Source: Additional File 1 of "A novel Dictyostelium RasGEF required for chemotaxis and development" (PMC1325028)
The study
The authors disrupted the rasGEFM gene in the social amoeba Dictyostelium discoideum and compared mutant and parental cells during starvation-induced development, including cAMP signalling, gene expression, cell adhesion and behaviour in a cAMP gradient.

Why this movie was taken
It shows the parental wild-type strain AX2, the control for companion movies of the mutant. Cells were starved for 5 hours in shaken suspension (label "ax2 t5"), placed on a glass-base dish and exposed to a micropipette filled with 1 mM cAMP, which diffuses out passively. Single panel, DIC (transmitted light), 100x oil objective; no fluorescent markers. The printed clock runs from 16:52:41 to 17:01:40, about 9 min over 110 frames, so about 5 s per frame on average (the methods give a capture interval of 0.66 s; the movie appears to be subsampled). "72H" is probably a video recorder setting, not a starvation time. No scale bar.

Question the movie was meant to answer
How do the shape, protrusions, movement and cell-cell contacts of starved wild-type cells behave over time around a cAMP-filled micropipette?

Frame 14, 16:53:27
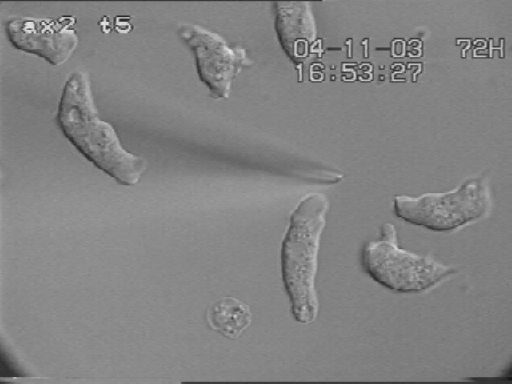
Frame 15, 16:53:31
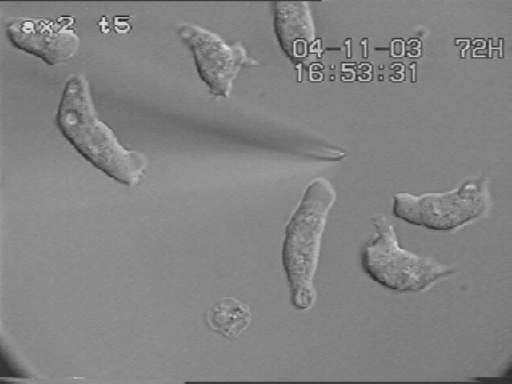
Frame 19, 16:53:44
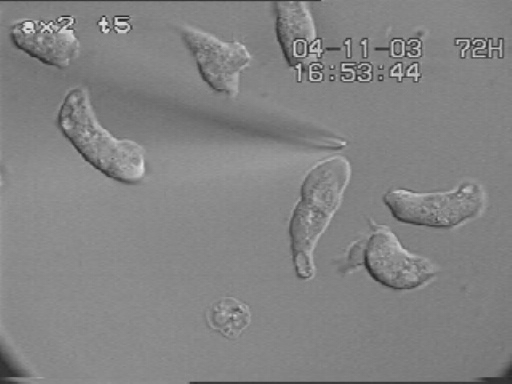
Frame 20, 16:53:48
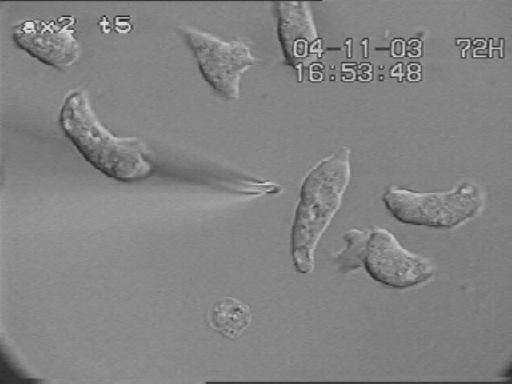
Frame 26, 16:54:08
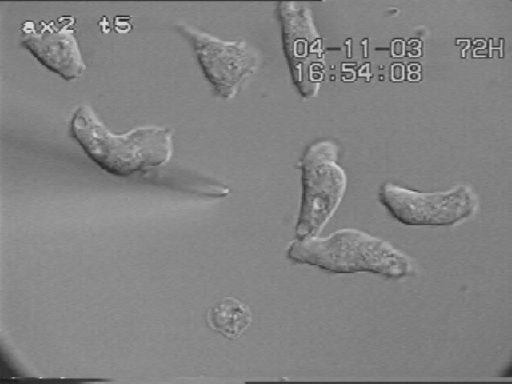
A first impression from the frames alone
A pinned tail lets go as a many-cornered cell becomes single-fronted. Seen: this cell keeps its thin tail point at nearly the same place from about 16:53:23 to 16:55:32, while its body stays triangular, sprouts side corners and makes little net progress. Between frames 50 and 53 (16:55:32 to 16:55:42) the tail point and the side corner disappear and one narrow tipward projection appears; directed travel follows. The notes describe the polarisation but not the preceding anchorage or its release. Established: in other crawling cells, rear detachment can trigger new protrusion, and tension can suppress or select fronts. Inference: the stuck tail, not weak cAMP sensing, may have held this cell unpolarised, and release freed membrane and cortex for one front. The reverse order, with a new front pulling the tail off, is equally possible at this sampling.

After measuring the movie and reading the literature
New front shows before the stuck tail releases
A starving amoeba sat for two minutes with its thin tail in one place and then pushed out a new front just before the tail came away, so final release did not start the front, though whether earlier slackening of the tail helped is untested.

What could not be tested comes first. The movie has a frame every 3.5 s, no adhesion, myosin or tension reporter, and no experimental tail release. Order can be read; cause cannot.

The upper wild-type cell does hold a thin tail in place for about two minutes. Its tip stays within a few pixels to frame 43 and about 10 px to frame 50, while the body moves about 16 px, then about 56 px in the next 39 s. It was only partly many-cornered: triangular, then mostly rounded, then with an upper-right corner.

The reader proposed that release of the tail freed one front, but thought the order unresolved. At frame 51 a lower projection is clearly out, about 10 SD above baseline, while the tail is still extended though slightly shorter; the tail is gone at frame 53. In 3 of 3 cells with a long tail that I could follow, a new front is visible before final tail loss: this cell, the lower-right cell and one in Additional File 3. Final release therefore did not start these fronts. Long tails also coexist with one clear front, and in the mutant of Additional File 2 a withdrawn tether is not followed by one front.

The evidence is less clean than a strict front-first rule. In no cell was the tail clearly unchanged when the front began: this cell's tail slackened at frames 43-44 and partly recovered, the lower-right tail shortened slowly beforehand, and in Additional File 3 tail and front began to move together. The trigger is also uncertain. The pipette moved to the lower left 28 s before the new front, but an earlier move, to directly below the cell, produced no turn in about 70 s. The front's direction (16-21 degrees left of down) fits the new pipette position (27) and a neighbouring cell (24) about equally.

I infer ordinary front-led turning (about 70%). In the same strain and assay, cells turning laterally or reversing toward repositioned cAMP form a new front first, and at polarisation onset the rear follows by about 14 s on average (PMC5863766). The source paper gives the same general sequence, ending in uropod detachment, without describing this cell.

One possibility remains: slackening before release may help a stalled cell turn (about 12%). It rests on two cells with one at odds, and coincides with the pipette move in the focal cell. As it stands this is a known behaviour.

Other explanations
1. Final tail release triggers the front (the reader's inference). For: both within 10 s. Against: front visible first in 3 of 3 cells; a long tail and one clear front coexist in S3 frames 14-42 and in the upper-right cell of the main movie, frames 5-13; S2 tether withdrawn over frames 20-32 without a single front (mutant). About 5%.

2. Partial slackening or slow shortening of the tail permits the front. For: focal dip at 43-44; lower-right tail shortens before its new fronts; the focal cell failed to turn after the first pipette move while its tail was fixed. Against: focal tail reach recovers to 178-180; the dip coincides with the pipette jump; S3 onset is concurrent; single-fronted cells with long tails. About 15%.

3. Common cause with another trigger: own pseudopod cycle, or signal or contact from the converging neighbours. For: bearing to the neighbour 24 degrees fits as well as the pipette 27; no response to the first move. Still front-led, so it competes only for the trigger. About 50% of the trigger.

4. Artefact (splice, focus, clock overlay). Against: clock continuous, no frame-difference jump at 50-53, body sharpness steady. Under 2% for the order; the tail end is blurred, so its reach is less certain.

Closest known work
PMC5863766 (Cramer, Kay, Zatulovskiy 2018; opened) is nearest. Same: AX2, DIC, cAMP micropipette, pipette repositioned, transient delocalised protrusions, then new front first; rear retraction about 14 s later on average at polarisation onset. Differs: 1 s sampling, many cells, F-actin and myosin reporters; a long fixed thin tail is not singled out in the passages read; rear-first was found with the repellent 8CPT-cAMP. Left as new: only one described example with a long-held tail, and the unanswered question of slackening.

PMC3096608 (opened): model and cells reorient when the source is moved; tail anchorage not addressed in the passages read.

PMC3808352 (abstract only): neutrophils with defective uropod retraction keep normal polarisation and pseudopod extension. PMC6863396 (abstract only): membrane tension and rear retraction in 3D matrix. PMC3086868 (abstract only): adhesion and keratocyte shape.

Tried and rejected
Outline solidity as a measure of corners: no clear change at release (0.84-0.92 in nearly all frames). Segmentation after frame 53 merges with neighbours; a constrained tracker is usable to about 59-61. Dead-cell drift check was clean to frame 31 and at 51-56, unreliable at 36-46. S3 'top-left' front window was insensitive to the front and is not used; the front there is judged by eye, and its tail mask sticks to a left-behind remnant at x about 310 until frame 59. Lower-right outline merges with a neighbour at frames 14-19 and 21-27, so those frames were judged by eye. My first draft said the S3 and lower-right tails were unchanged when the front formed; the measurement did not bear that out and the claim was narrowed. Second trial, frames 70-110: no clear pinned release.

